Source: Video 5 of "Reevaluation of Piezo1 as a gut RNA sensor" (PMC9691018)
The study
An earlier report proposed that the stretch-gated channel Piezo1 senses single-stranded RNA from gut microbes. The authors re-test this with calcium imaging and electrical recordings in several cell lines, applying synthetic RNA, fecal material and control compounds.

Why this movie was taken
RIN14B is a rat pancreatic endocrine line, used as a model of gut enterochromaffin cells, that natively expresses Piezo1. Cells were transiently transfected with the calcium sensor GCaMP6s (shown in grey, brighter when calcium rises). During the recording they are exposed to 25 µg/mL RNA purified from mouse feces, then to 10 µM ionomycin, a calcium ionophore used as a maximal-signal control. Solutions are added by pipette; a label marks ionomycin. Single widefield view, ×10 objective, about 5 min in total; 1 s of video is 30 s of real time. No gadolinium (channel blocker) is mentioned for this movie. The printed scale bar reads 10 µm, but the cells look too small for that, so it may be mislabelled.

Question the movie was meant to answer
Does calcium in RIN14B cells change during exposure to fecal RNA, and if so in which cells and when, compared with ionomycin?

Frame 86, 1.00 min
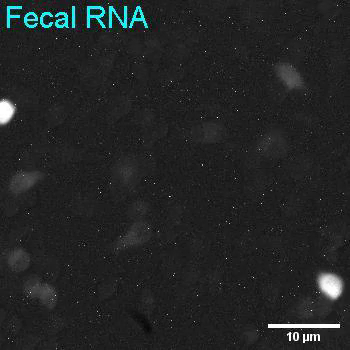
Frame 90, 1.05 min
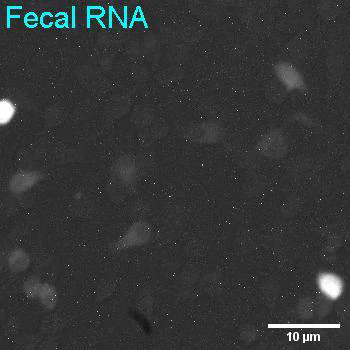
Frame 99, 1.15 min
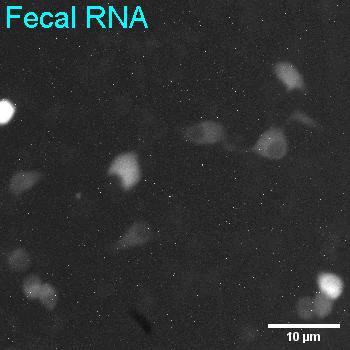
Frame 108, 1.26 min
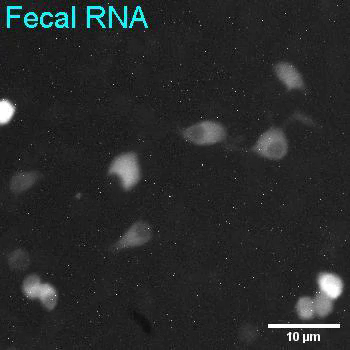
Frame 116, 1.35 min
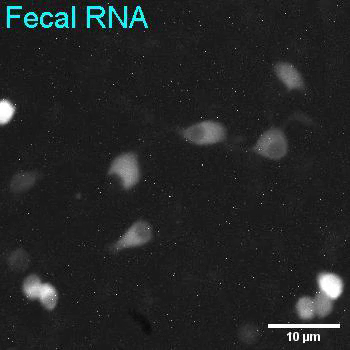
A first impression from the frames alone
A tiny fixed spot lights up with the RNA-period response, vanishes, and returns before ionomycin visibly loads the cells. Seen: no spot in the sampled frames up to 1.00 min. It is present at 1.05 min, clear at 1.14 to 1.35 min, fading at 1.42 to 1.46 min and nearly or fully gone by 1.55 min. It is back at the same place at 3.85 and 3.98 min, before the bath glow and broad loading at 4.02 to 4.08 min, and persists weakly to 5.00 min. The earlier notes do not mention it. Repeated appearance at one site argues against drifting debris and against a hot pixel. Inference: it may be a calcium-active varicosity, process tip or bleb of a dim GCaMP6s cell. A small volume with a high surface-to-volume ratio would change calcium sooner than a cell body and could be the earliest responder to both additions. Alternatives are a particle stuck at that site or a focus change at each addition, although the second appearance does not coincide with the glow.

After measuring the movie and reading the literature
A speck of cell shows its own calcium
One speck about an eighth of a cell wide brightened when gut RNA reached the dish, slightly before most cell bodies, went dark, and brightened again about 15 seconds before the calcium ionophore arrived, so it is probably a thin cell process or cell fragment with its own calcium activity.

First, what could not be tested: there is no second colour, membrane marker, vehicle movie or other RIN14B movie, so neither the identity of the speck nor its dependence on RNA is proven. The claim rests on one speck with two events.

The speck is real. It sits in a gap between RIN14B cells, is about an eighth of a cell wide, and switches on, off and on again at one place: local brightness 7 to 33 in the RNA response, 5 for over two minutes, 23-29 before ionomycin, then up to 37. No empty site changed by more than 3.2. A faint trace remains between events, against an arriving particle.

When RNA arrives, the speck is at half its peak at frame 90. A thin process is at 0.33, a weak thin link at 0.24, and six of eight cell-body objects are at 0.07 or less. Two cell bodies go against the rule, at 0.18 and 0.51; the latter was already fluctuating. One image (3 s) later the nearest soma has nearly caught up. At ionomycin the speck shows no lead at all. Surface-to-volume ratio is therefore a plausible but untested reason for a small lead in one of two additions.

The second rise was read as an early ionomycin response. It starts at 318-322, whereas bath glow and most cells move at 343-348. The label does appear at 318, but the RNA label also precedes its glow, by 26 frames, so labels run ahead here. A spontaneous event is simplest; the authors report such transients in this line. Against that, four of twelve other traces also start rises in 318-335, as many as in any window of that length, though with a stricter threshold only one does. Disturbance from removing solution stays possible, about 30%.

Focus change is unlikely: background is flat and an unsaturated cell keeps its sharpness, although one saturated cell at the edge changed. None of eleven traces follows the speck through both events, so it looks independently active: a process tip, bleb or fragment.

Video 4 supports this with two objects in HEK293 cells. A knob on a dim cell leads its own soma after dietary extract and later fires while that soma is silent. Videos 1 and 3 gave no counterpart. The behaviour is thus not specific to RIN14B cells or to RNA.

The paper measures whole cells and does not mention it. Bleb-confined calcium with the same sensor and local events in fine astrocyte processes are known. This is a small new case of a known kind.

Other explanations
Drifting or stuck fluorescent particle, about 8%: smooth decay, return to one site and the residue argue against; a tethered particle moving in depth is not excluded.
Focus change or bath glow, about 4%: sharpness of the top cell is 0.141-0.150 before and 0.140 in event 2, within its range over the movie; two saturating bright cells are less informative, and the left one did change (0.157 to 0.184). Background is flat in event 2. In event 1 glow could add a little, but 150 empty sites did not rise.
Hot pixel or compression, about 1%: several pixels, tracks the additions.
Small or out-of-focus cell cap, about 7%: a faint disc lies beside the spot but does not rise with it.
Cause of event 2, untested: spontaneous activity about 65%, mechanical disturbance from solution removal about 30%. For disturbance: the Ionomycin label starts at 318, solutions were removed by pipette, the Video 4 knob also fires at 318, and 4 of 12 other traces start rises in 318-335, equal to the busiest 18-frame window (3.5-5.8% of windows reach it, post hoc). Against: with a stricter threshold only 1 of 12 does (65% of windows reach that); no frame disturbance; all 4 cells were active earlier; Videos 1, 3 and 4 show no burst in that period.

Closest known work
Nearest opened: PMC7817837 (passages): GCaMP6s in DLD1 cells shows higher calcium in expanding blebs than in the cell body. Same: calcium confined to a micrometre-scale compartment, same sensor. Differs: attached cycling blebs, other line, no RNA.
PMC8533159 (review, passages): local calcium events in fine astrocyte processes, some fast. Same principle, other cell type.
PMC6726244 (passages): model of calcium in fine astrocyte processes.
PMC11906356 (passages): cell-released vesicles, blebbisomes about 10 µm, others 0.5-10 µm; my search for calcium terms returned no calcium recording.
PMC9691018 (passages): same movie, whole cells only.
Left as new: one such compartment in a RIN14B culture given fecal RNA. My searches found no paper on it.

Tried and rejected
My first comparison at frame 90 used selected soma sites and gave 'all at or below 5%'; the whole-field test gives 6 of 8 at or below 7%, so the claim was narrowed. Looser event counting put the spot's minor fluctuation at 240 or 262 as an event; it vanishes at a higher threshold. Trace matching found no parent cell; the 0.97 match with a cell about 105 px away rests on one event. A shift of about 1.3 px between events could not be separated from drift. Debris contrast was too coarse for focus. Most compact hits in Videos 1, 3 and 4 were rounded cells or moving objects.

